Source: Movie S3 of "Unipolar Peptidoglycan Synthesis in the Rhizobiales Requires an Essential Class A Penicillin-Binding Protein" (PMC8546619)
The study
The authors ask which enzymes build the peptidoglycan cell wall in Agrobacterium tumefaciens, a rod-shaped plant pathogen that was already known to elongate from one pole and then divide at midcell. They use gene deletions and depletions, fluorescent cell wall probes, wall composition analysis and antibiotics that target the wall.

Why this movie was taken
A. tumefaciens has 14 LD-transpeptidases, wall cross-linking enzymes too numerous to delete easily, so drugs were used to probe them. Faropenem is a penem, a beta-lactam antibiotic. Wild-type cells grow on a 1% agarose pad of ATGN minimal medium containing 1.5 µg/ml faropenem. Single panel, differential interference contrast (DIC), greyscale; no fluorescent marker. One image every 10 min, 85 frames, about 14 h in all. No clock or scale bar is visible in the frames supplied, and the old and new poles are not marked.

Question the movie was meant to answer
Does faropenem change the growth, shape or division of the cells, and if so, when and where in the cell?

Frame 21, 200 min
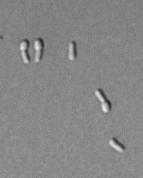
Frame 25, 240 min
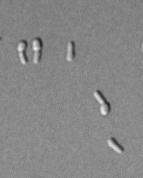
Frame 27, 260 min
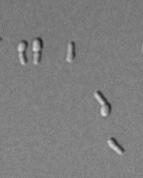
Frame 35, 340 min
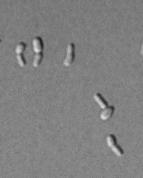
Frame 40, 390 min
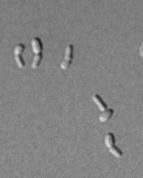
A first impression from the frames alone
The narrow side of a damaged junction lengthens at near-normal width. Seen: while the bulge broadens, the neck moves away from the fixed narrow pole, and the narrow half lengthens by roughly a fifth and then about a tenth more without widening. The rod beyond this cell later gains length on the narrow side of its bend too. Inference: wall may be inserted on both sides of a stalled division site, yet only one side yields. This could mean that the two sides use enzymes of different drug sensitivity, or that material near old wall is rescued by existing cross-links. It would be hard to explain if all new wall in faropenem were equally weak. The neck could instead slide by reshaping the bulge's base without new synthesis.

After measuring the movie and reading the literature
Thin half lengthens as the lopsided cell divides
In three of four lopsided bacteria measured under a wall-targeting drug, the unswollen half also grew longer beside the waist, which ordinary wall building on both sides of a slow division site would explain, although no wall label was used to prove it.

Three things that would settle the cause are absent from this movie: a label for new wall, a pole marker, and an untreated wild-type control. What follows is seen as shape only, in four cells.

Faropenem makes one half of each Agrobacterium cell swell. The first reader saw the other half of the longest cell lengthen and suggested that a stalled division site inserts wall on both sides while only one side yields.

The lengthening is real. With frames registered on the narrow pole, pole-to-neck distance is near 13.2 pixels at frames 17-21, reaches 17 by frame 39, then stays flat for over seven hours. Rod width hardly changes, though the zone at the neck is 7-10% wider than most of the older rod.

It has two phases in this cell. Until about frame 36 the narrow half, the bulge and the whole cell all gain area, and until frame 30 the neck keeps its width: this is growth beside an unclosed junction. From 36 to 40 the narrow half gains what the bulge loses and the total is constant, while the neck pinches shut: this is reshaping. So the reader's alternative, a neck that slides, accounts for roughly the last third.

The pattern is uneven. Three of four cells lengthen on the narrow side. In the lower cell both sides grow while the neck barely narrows, which fits a stalled site with growth on both sides, but its narrow side then widens to 10-11 pixels against 8.5 and forms a lump. Cell 2's neck shifts by about 20%, with poorer data. Cell 1 does not lengthen; it has stopped growing entirely. Only one cell therefore shows clean lengthening at near-normal width, and the idea that one face resists the drug is contradicted by one of the three that lengthen. In the longest cell the bulge also appeared first, so it may be earlier polar wall.

I favour, at about 65%, ordinary midcell wall building on both sides of a slow division site, followed by capping of the intact rod. The paper's model draws wall on both sides of midcell, and another study found label on both sides of the septum in untreated cells. The paper says that the other daughter retains its rod shape, and its Fig 5C seems by eye to show the same lengthening, unmeasured. Its bulk wall analysis in faropenem cannot separate the two sides.

What is left as new is small: a measurement, in one movie, that the unswollen side also lengthens under faropenem. A two-colour wall label, read on each side of the neck, would test the cause.

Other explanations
1. Neck slides by reshaping the bulge base, no insertion. About 15% as the main cause; seen as a contributor. For: frames 36-40 of the longest cell, narrow side +9 px2, bulge -9 px2, total unchanged. Against: before that the bulge and narrow side grow together, and in cell 4 both sides grow with a stable neck.

2. The two faces differ in drug sensitivity, or old wall rescues one face (reader's idea). About 10% as a needed cause. For: the longest cell stays narrow on one side. Against: in cell 4 the narrow side widens too, so 1 of 3 lengthening cells contradicts it; and the bulge of the longest cell was visible by frames 14-17, before the lengthening, so the yielding wall need not be septal.

3. New-pole elongation of the old-pole daughter after division. About 5%. Against: lengthening precedes closure in the longest cell and occurs without closure in cell 4; nothing follows closure for over 6 h.

4. Uniform stretch of the old rod, below 5%: width constant, dark-flank texture not stretched (weak).

5. Drift, focus or DIC edge artefact, below 5% for the longest cell's shift, since both flanks move and the plateau is stable. Exact percentages depend on the neck criterion, which differed by 1-2 px between methods.

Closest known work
Nearest: PMC8262873 (passages opened). In untreated A. tumefaciens, wall label lies on both sides of the developing septum, and both daughters then grow from the septal poles. Same organism and process; no drug and no one-sided bulge.

PMC8546619 (source, opened): same movie, rod shape retained by the other cell, two-sided midcell model. No measurement of the narrow half.

PMC11527210 (passages opened): LD-transpeptidase mutants are mostly more faropenem-sensitive, and one group is rounded with less new-pole label. Supports growth-pole weakness; passages read do not treat narrow-side growth.

PMC5900048 (passages opened): wild-type constrictions form slightly toward the new pole; no faropenem in the passages read.

PMC6269477 (abstract only): preseptal wall synthesis in E. coli without PBP3; an analogy.

Left as new: the measurement that the unswollen half lengthens beside the neck in faropenem in 3 of 4 cells, while the bulge is growing in at least two of them.

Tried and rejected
Integrating DIC into a phase-like map smeared outlines. Bulge area by filled mask failed once the bulge interior lost contrast (59 px2 at frame 34 with the bulge plainly present); replaced by a convex hull at four thresholds. Automatic bright-flank ends are invalid for the longest cell before frame 17 and for cell 2 throughout (jumps of several px). The dark-notch detector sits at its limit in early frames and is used only from frame 27. The shortest-chord neck finder was run on all four cells as a check: it fails for the longest cell after frame 32 (28 at the higher threshold), for cell 2 at the higher threshold from frame 36, for cell 4 at the higher threshold from frame 56, and for cell 1 at some frames; those values are not used. My earlier reading that lengthening goes hand in hand with closure was dropped: it precedes closure in the longest cell and cell 4's neck does not close. Movies S1 and S2 were set aside as controls: no drug and no untreated wild type.

